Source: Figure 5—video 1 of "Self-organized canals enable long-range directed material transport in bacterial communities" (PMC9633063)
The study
The authors grow P. aeruginosa colonies on soft agar plates and study open, fluid-filled channels in them, which they call canals: how these form and what they may do for the colony.

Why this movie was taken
To look at outer membrane vesicles (OMVs, particles shed by the bacteria, about 150 nm mean size) inside a canal. The colony is PA14 flgK::Tn5, which lacks flagellar motility but keeps type IV pili. OMVs were purified from a culture of the same strain, stained with the membrane dye FM 1-43FX, and about 200 nl was microinjected into a canal about 15 mm from its tip. The movie was taken about 2 min later, at about 5 mm from the tip. One greyscale fluorescence panel; bright signal is the dye on the OMVs, and the colony itself is not labelled. Wide-field microscope, ×10 objective, 0.1 s exposures, 10 frames per second, played in real time. No clock is printed. Scale bar 100 µm.

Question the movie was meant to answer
What do the labelled vesicles do in this part of the canal, and how do they behave across its width and over time?

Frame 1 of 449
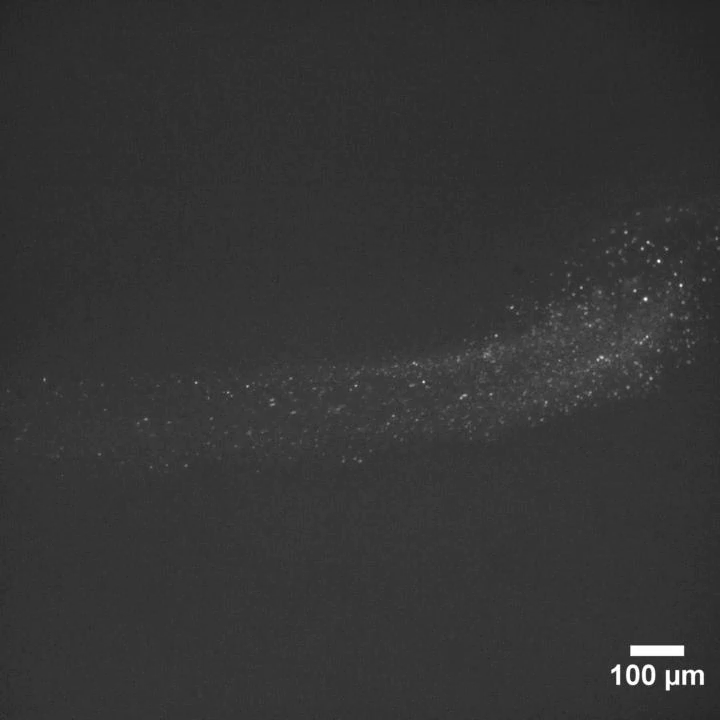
A surface colony of *P. aeruginosa* sits on soft agar, cut by an open, fluid-filled canal. In *P. aeruginosa* colonies generally, secreted rhamnolipids lower surface tension, and a surfactant gradient can pull liquid along a free surface; that is a probable driver here, but this movie does not test it. The cells lack flagellar motility, so flagellar swimming should not stir the canal. The injected OMVs have no motor and report how the fluid carries them and where they stick.

Stained OMVs already occupy a curved band roughly 200 µm across, broader and more crowded at the bend, and almost none lie in the unlabelled colony alongside. The canal therefore confines them at this moment. They have come about 10 mm in about 2 min, roughly 80 µm/s on average. Diffusion would take months for 150 nm particles, so bulk flow must have brought them, although the injection itself may have helped push them.

Several mid-canal spots are slightly elongated along its axis, while many near the margins are round, hinting at faster transport in the middle and slow or attached vesicles at the edges. The brightest spots may be OMV clusters. One frame cannot show direction or prove attachment.

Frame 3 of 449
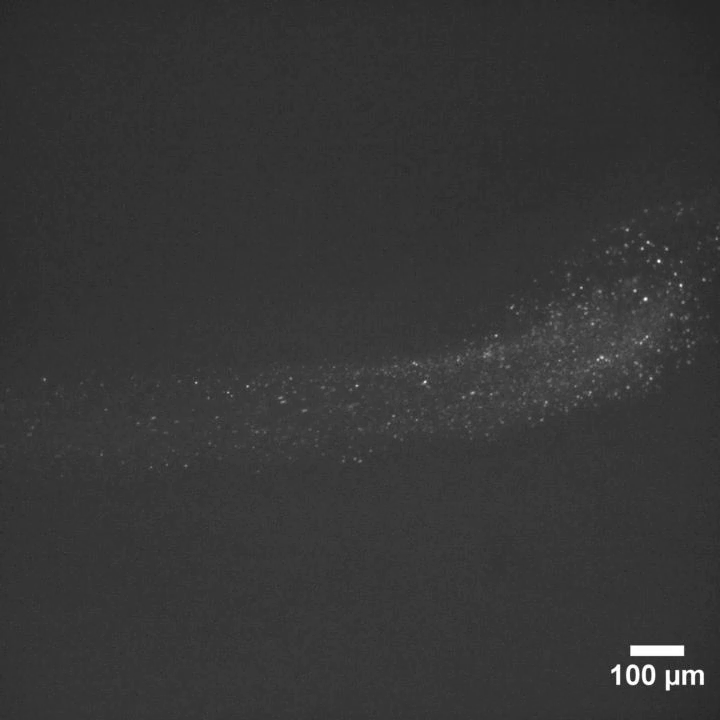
The canal fluid is carrying OMVs along its length toward the bend, while other OMVs are held in place. In the single recorded step between these frames (0.1 s, because each recorded image fills three stored frames), a distinctive mid-canal pair advances about 18 µm together, and several other elongated spots move 15-20 µm the same way, giving roughly 150-200 µm/s. This shared direction means bulk flow, since Brownian motion would shift them less than a micrometre or so, in random directions. The speed is about twice the average needed to arrive from the injection site, so flow of this strength could have brought them, though residual injection pressure is not excluded.

Many OMVs near both margins, and the brightest ones in the bend, have not measurably moved. They are probably attached to the canal boundary or caught in very slow fluid beside it. A few within the canal's width also stay put, possibly on its floor, because wide-field imaging merges depths. Which way the tip lies cannot be read from these frames.

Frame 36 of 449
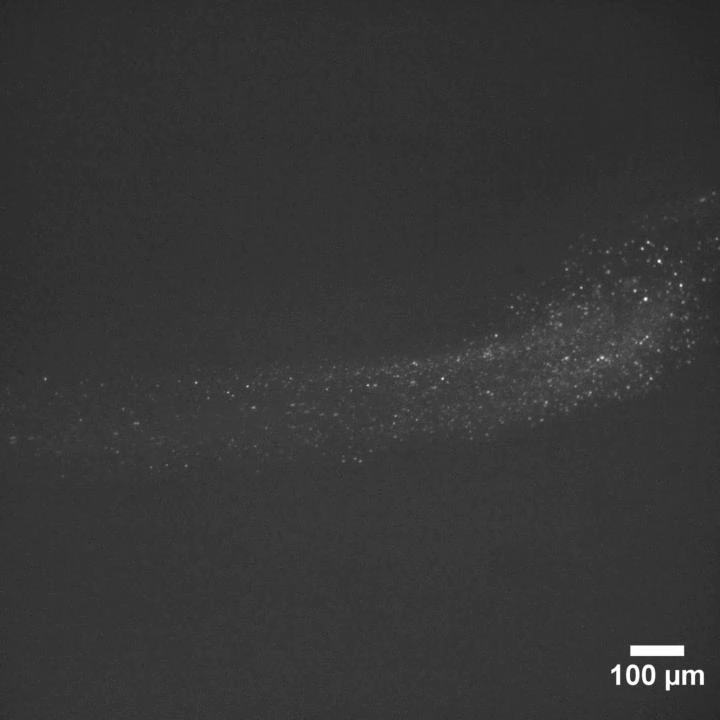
The canal keeps its fluid moving toward the bend, and OMVs now separate into three speeds. A mid-canal group including the distinctive pair continues at roughly 160-190 µm/s, much as in the first step. By 1.2 s fresh elongated OMVs occupy mid-canal, so the flowing population has been replaced from upstream.

Two bright OMVs some 30 µm inside one margin creep the same way without stopping for long, at only about 30 and 20 µm/s. They are probably in sheared fluid near the wall or floor, where drag slows flow, or are rolling along a surface; as likely clusters, they might also be settling.

Many margin OMVs and the brightest ones in the bend hold their positions to within about a micrometre. Free 150 nm particles would diffuse two to three micrometres along any axis in this time, so slow fluid alone now looks unlikely: these are probably attached or trapped, though by what is not shown. The labelled band's outline is little changed.

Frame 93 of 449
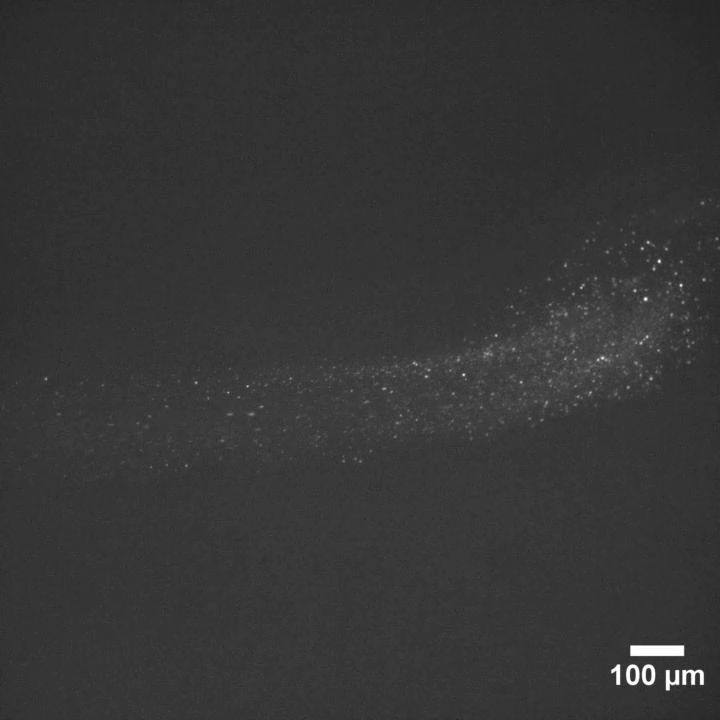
The canal keeps replacing the OMVs in its mid-stream while most of its attached population stays put, so the split between flowing and held vesicles persists to 3.1 s. Other elongated OMVs now occupy mid-canal, whereas groups on both margins and the brightest OMVs in the bend stay within about a micrometre of their positions 1.9 s earlier. Free vesicles would diffuse roughly 3 µm along any axis in that time, which strengthens the case for attachment or trapping.

One bright slow OMV near the margin shows an intermediate state. It advances only about 5 µm in the first 0.7 s, then about 35 µm in the next 1.2 s, still toward the bend, so it creeps unevenly. Mid-canal OMVs still look streaked while it lingers, so the flow probably did not stop; brief contact with the wall or floor, followed by release or rolling, is more likely, although a change of depth within sheared fluid remains possible.

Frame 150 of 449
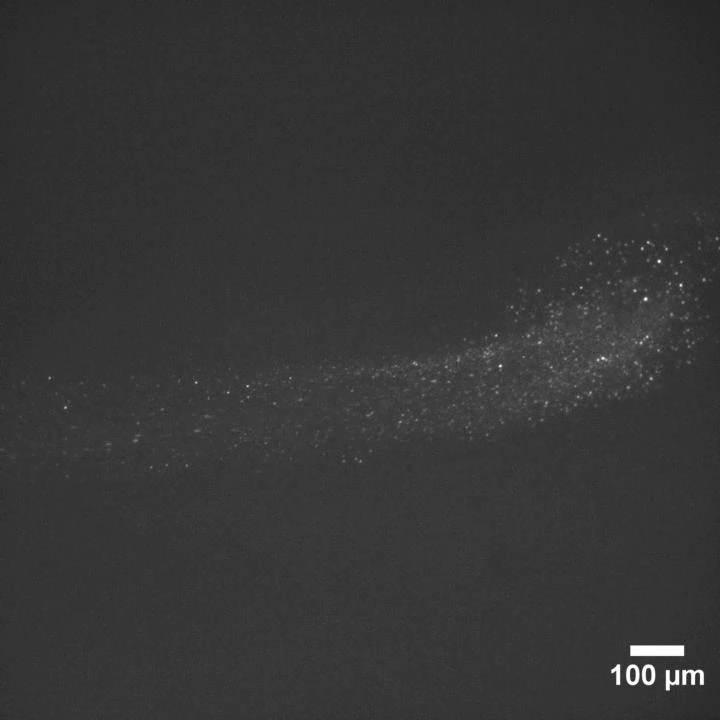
The canal still carries OMVs toward the bend at 5.0 s, and a vesicle's position in the stream appears to set its speed. The bright slow OMV near the margin travels about 70 µm in 1.9 s without a clear pause, speeding up from roughly 25-30 to nearly 60 µm/s. Its path also takes it farther from the curving margin, so it has probably crossed into faster layers of sheared fluid. This favours shear over the wall contact and release I preferred earlier, although rolling or a change in depth remains possible.

Fresh elongated OMVs occupy mid-canal upstream, while the brightest vesicles in the bend and most margin OMVs hold their places. Holding is not always rigid: far upstream, a bright OMV on the inner margin slips about 8 µm toward the bend between about 3.5 and 5 s, as if its anchor gave a little. On the inner side of the bend, the sparse outer fringe is rearranged: its outermost OMVs change while several just inside remain. Slow drift along a shallow canal edge could explain this, but individual paths there are too uncertain to show it.

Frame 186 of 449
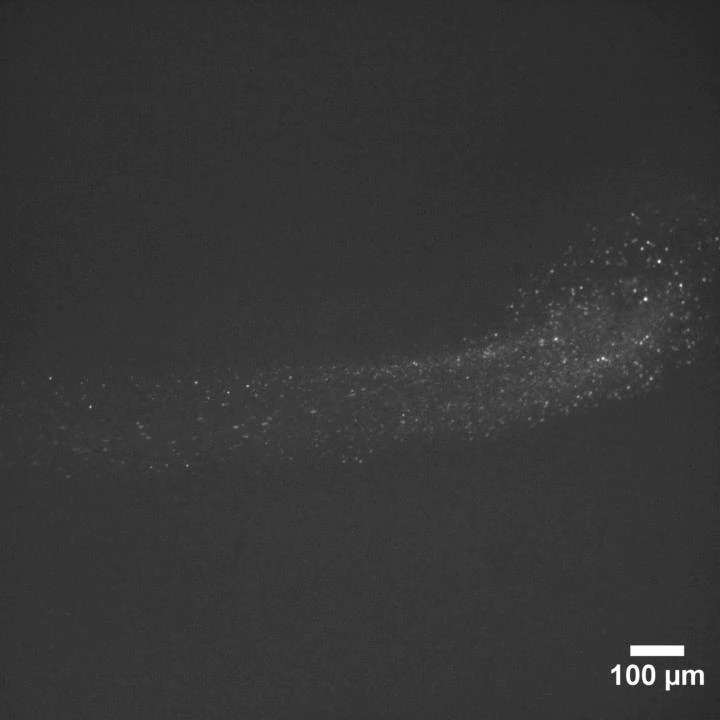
At the inner side of the bend, the canal's sparse outer fringe is moving fluid: its outermost bright OMV drifts steadily along the edge for about 75 µm in 1.2 s, quickening from roughly 30 to 60-75 µm/s. This path resolves the uncertainty in my last note. It shows that the liquid extends into this fringe and flows more slowly there, probably because drag is high in a shallow rim. Neighbouring OMVs just inside it stay fixed, so mobile and held vesicles share the same edge zone.

The slow OMV tracked earlier continues into the bend, covering about 115 µm at roughly 95 µm/s, up from nearly 60. Its smooth progress further supports transport in sheared fluid over repeated sticking. Upstream, another bright OMV creeps at only about 40 µm/s while elongated vesicles keep replacing one another in mid-canal. The brightest OMVs in the bend and several margin groups remain in place, now for 6.2 s, consistent with firm attachment or trapping.

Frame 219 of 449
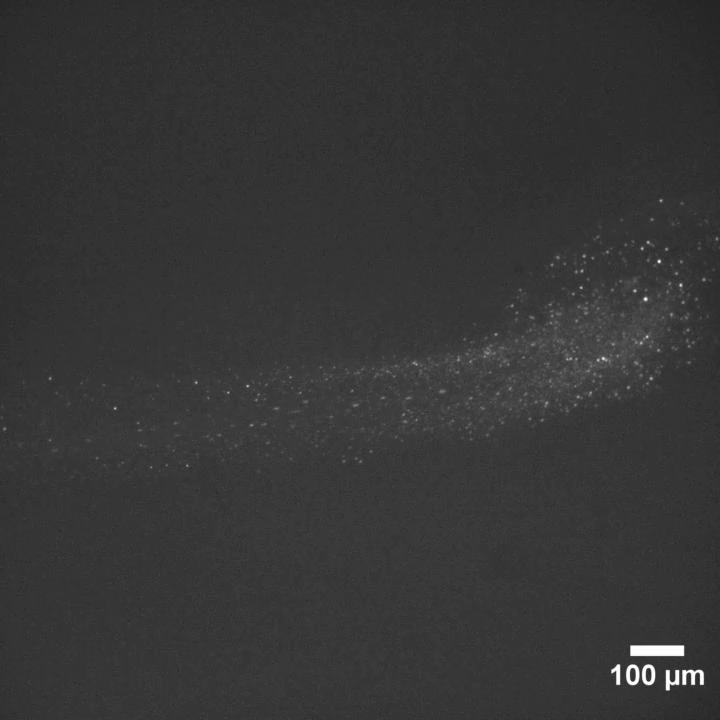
The canal's central stream is as fast now, at 7.3 s, as at the start. A distinctive elongated OMV can be followed in mid-canal over the last 0.5 s, advancing about 130 µm toward the bend, or roughly 240 µm/s. A residual injection push would probably have faded in the minutes since injection, so a sustained drive is more likely, though its source is not shown.

Closer to the margin, the bright OMV upstream covers only about 45 µm in 1.1 s, near 43 µm/s, much as before. The outermost fringe OMV continues around the inner bend at about 50 µm/s, and other OMVs have appeared along that rim.

The canal also captures vesicles. In the inner fringe, an OMV that had been creeping at about 16 µm/s comes to rest at about 6.5 s, and well inside the canal another stops at about 7.2 s with fast vesicles passing it, probably on the floor beneath the stream. The brightest OMVs in the bend and the margin groups stay put. A brief softening affects held and flowing OMVs alike, so it reflects focus rather than release.

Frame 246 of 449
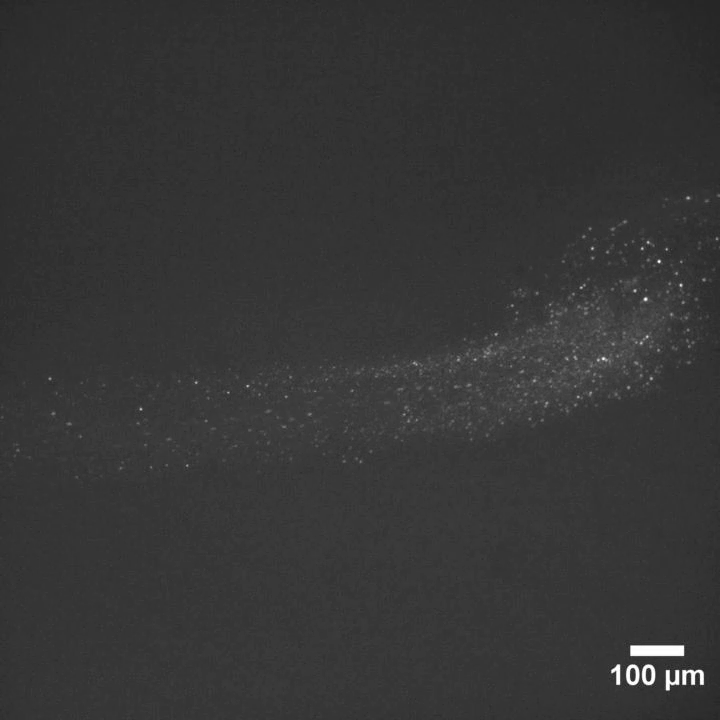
The canal's inner fringe is now carrying a whole group of OMVs around the bend, so transport there is not limited to the outermost vesicle followed earlier. One member of this loose group moves about 80 µm in 0.9 s (nearly 90 µm/s). Its neighbours follow similar curved paths and roughly keep their arrangement, as expected of laminar flow: at this speed and width, viscosity should dominate and the fluid should follow its boundary without eddies. The outermost OMV ahead moves at only about 60 µm/s, consistent with stronger drag at the rim. The central stream also turns to this inner side, whereas the outer part of the bend holds only fixed OMVs. Fluid there is therefore nearly still, or vesicles are pinned to surfaces beside the stream.

The slow OMV upstream covers about 50 µm, quickening slightly to about 53 µm/s, while mid-canal vesicles keep being replaced. The brightest OMVs in the bend, the margin clusters and a few in the inner fringe remain fixed at 8.2 s, even with flow passing nearby, as do the OMVs that stopped in the previous interval. This further supports attachment or trapping, though not its cause.

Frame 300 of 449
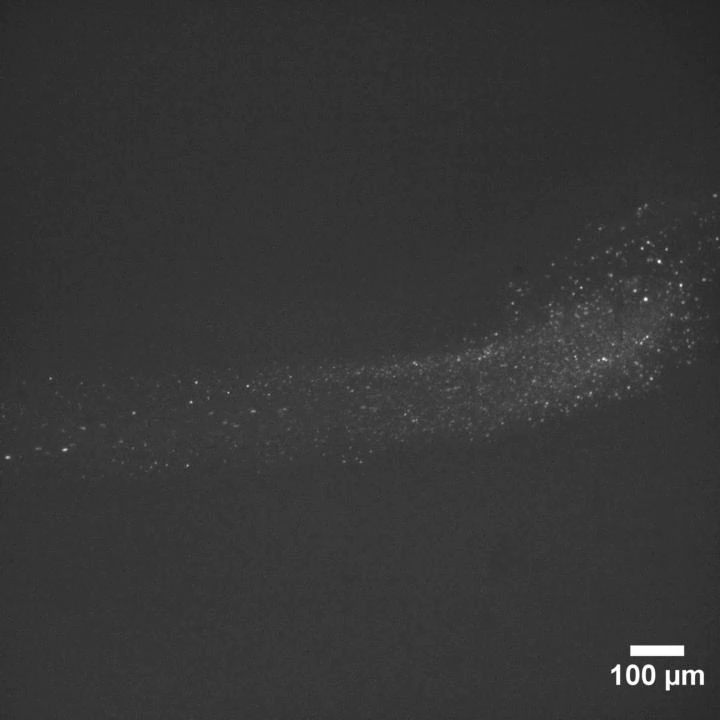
The canal exchanges vesicles between its held and flowing populations. Well inside the stream, an OMV that had sat fixed since the start lets go at about 8.7 s, just before a brighter flowing OMV passes it, and drifts off toward the bend at about 60 µm/s. Roughly 1 s later an OMV drifting through the inner fringe stops and stays. Attachment is therefore reversible for at least some vesicles, though nothing shows whether the passing one caused the release.

In the inner fringe, sheared flow stretches out the travelling group. A close pair at its leading outer edge has quickened to roughly 120-135 µm/s and rounds the bend, gaining on the rim OMV ahead, which moves at about 60 µm/s, while trailing members follow at an estimated 75 µm/s. The group therefore keeps its arrangement only briefly, correcting my last note. By 10.0 s the fringe is sparser, so supply is probably patchy.

Upstream, two very bright OMVs, probably clusters, enter toward the outer side of the stream. One moves at about 240 µm/s, so near-central speed extends beyond mid-canal, and large bright particles are not inherently slow. The brightest OMVs in the bend and most margin clusters remain held.

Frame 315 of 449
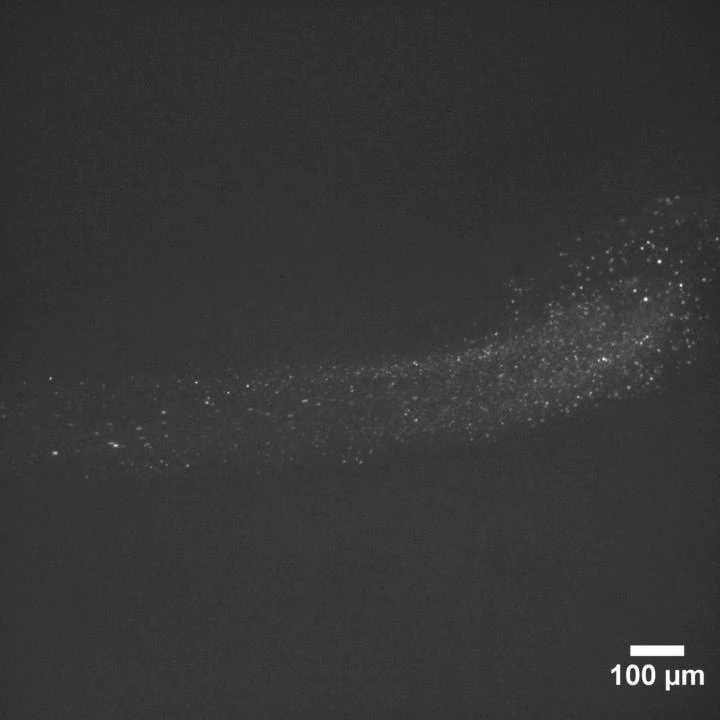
The canal's flow is sheared through its depth as well as across its width. Two very bright OMVs, probably clusters, travel toward the bend on the outer side of the stream at about 190 µm/s. Over 0.5 s a fainter elongated OMV on almost the same line covers about 135 µm (roughly 270 µm/s) and catches up with the leading cluster. Since both have nearly the same position across the canal, they are probably in different fluid layers, with the cluster nearer the floor. In these colonies such canals are several hundred micrometres wide but only 5-10 µm high (PMC9629828), so small changes of height should change speed strongly. The leading cluster has itself slowed from the 240 µm/s it entered with, while the fainter OMV shows that fast flow still extends beyond mid-canal.

Toward the inner margin, another OMV makes about 115 µm/s and the familiar slow one about 56, a graded fall in speed. The fringe pair rounds the bend at roughly 90-120 µm/s. The brightest bend OMVs and margin groups stay held at 10.5 s, even with fast flow nearby.

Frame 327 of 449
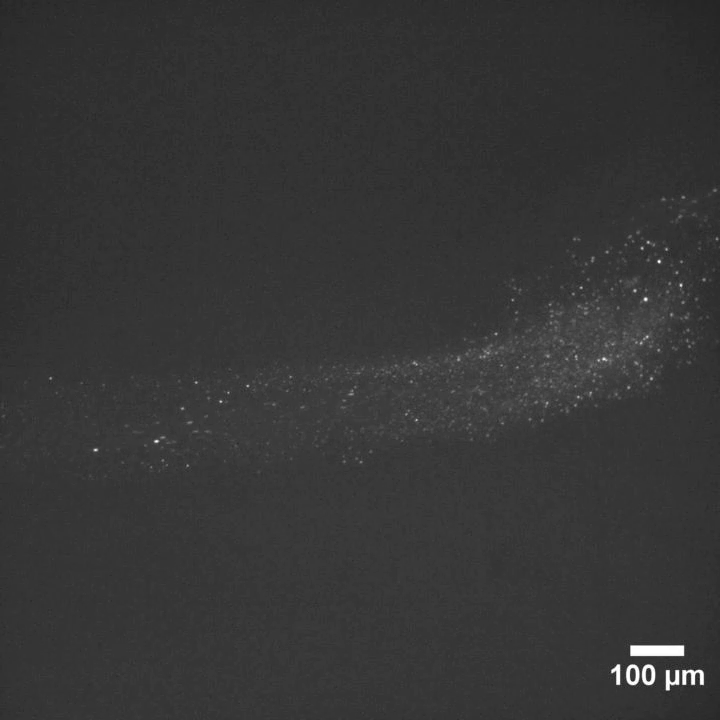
The canal's layered flow lets one vesicle overtake another on almost the same track. The fainter elongated OMV that had caught up with the leading bright cluster now slides past it, going from about 8 µm behind to about 12 µm ahead in 0.4 s. It makes roughly 240 µm/s against the cluster's 195. Their tracks lie only about 7 µm apart, too close for shear across the canal's width alone to explain the gap easily, so different depths remain the better reading. Neither visibly slows or deflects. Both clusters keep their speed, and their spacing stays near 110-115 µm, so neither shows signs of settling into slower fluid or sticking.

Toward the inner margin, speed still falls in steps: about 210 µm/s for an elongated OMV, then 90, then 65 for the familiar slow one. That OMV now drifts past several held vesicles, which, like the brightest ones in the bend, stay fixed at 10.9 s.

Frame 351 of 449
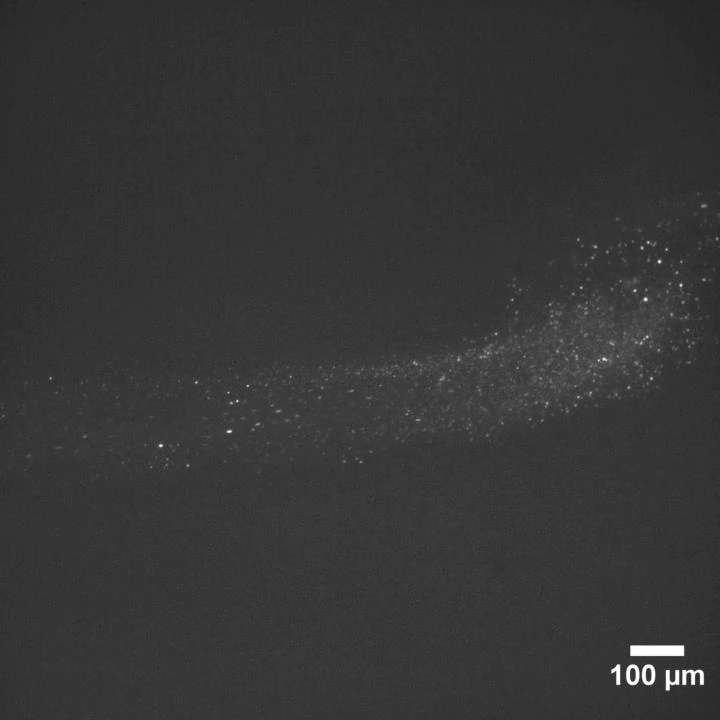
The canal's sheared flow is pulling its mobile OMVs apart, although they all still head toward the bend. The faint vesicle that overtook the leading bright cluster averages about 220 µm/s over 0.8 s and draws some 50 µm ahead, while the cluster makes about 170. The trailing cluster, on a track a few micrometres nearer the outer margin, makes about 153, so the pair's gap grows from about 115 to 130 µm. Both have slowed since the last note; small differences in depth or distance from the margin probably separate them. The slowing is particular to each vesicle rather than a pulse in the flow, because other mid-canal OMVs do not slow with them.

Toward the inner margin, the familiar slow OMV averages about 40 µm/s and then nearly stalls, while a neighbour at about 115 µm/s closes to within roughly 10 µm. Flow beside it continues, so it has probably neared or touched the floor. The brightest bend vesicles and most margin OMVs remain fixed at 11.7 s.

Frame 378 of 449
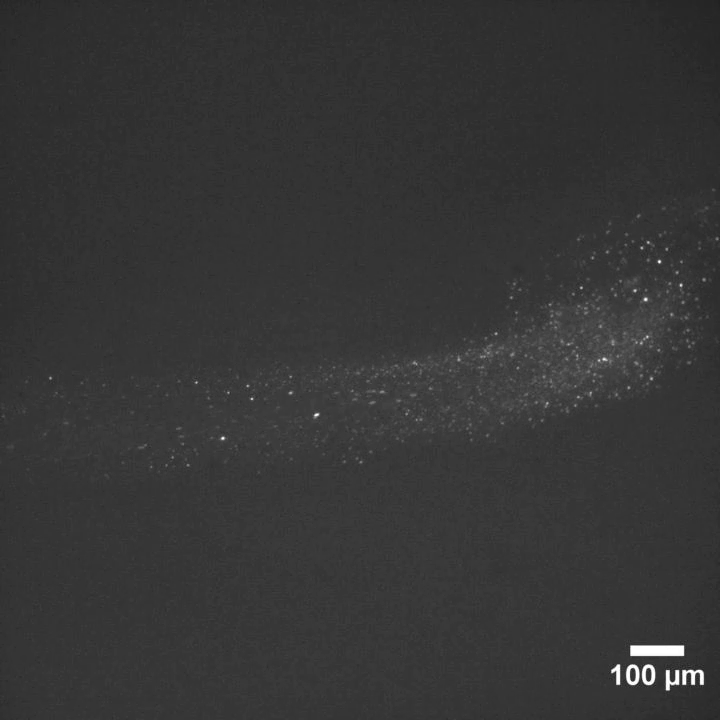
The canal's layered flow lets a faster OMV pass the familiar slow one toward the inner margin without carrying it along. The neighbour draws level and then pulls some 70 µm ahead, averaging about 125 µm/s. The slow OMV barely moves for roughly the first 0.3 s, then resumes at about 40 µm/s. Any floor contact was therefore brief, or it only drifted into very slow fluid; either way, it was not captured like the vesicles that stopped earlier.

On the outer side, the shear keeps separating the two bright clusters, whose gap widens from about 130 to 180 µm. The leader makes about 185 µm/s, while the trailing one slows to about 130 as it passes near held vesicles by the outer margin, probably in slower fluid close to the wall or floor.

The brightest OMVs in the bend and the margin groups are still fixed at 12.6 s, so passing flow has not visibly dislodged them, although other OMVs have come and gone.

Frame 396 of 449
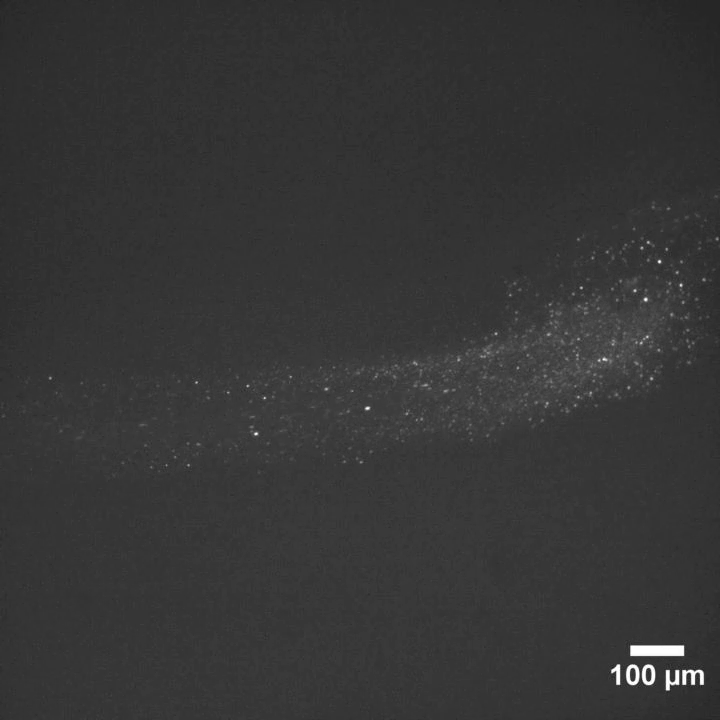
The canal's fast core keeps flowing while the two bright clusters lag further behind it, as expected if they are dropping into slower fluid. An elongated mid-canal OMV covers about 135 µm in 0.6 s (roughly 230 µm/s), whereas the leading cluster now makes about 160 µm/s and the trailing one about 105, widening their gap from 180 to about 215 µm. The trailing cluster's speed has roughly halved since frame 327, so settling, which I saw no sign of then, now looks plausible; drift toward the outer margin or Brownian wandering in depth could also contribute.

In the bend, another OMV is captured: it travels with the stream, then stops at about 13.1 s among OMVs already held there.

Toward the inner margin, the familiar slow OMV continues at about 40 µm/s without another stall, passing held vesicles, while the one that overtook it makes about 112. The brightest bend OMVs and margin groups remain fixed at 13.2 s.

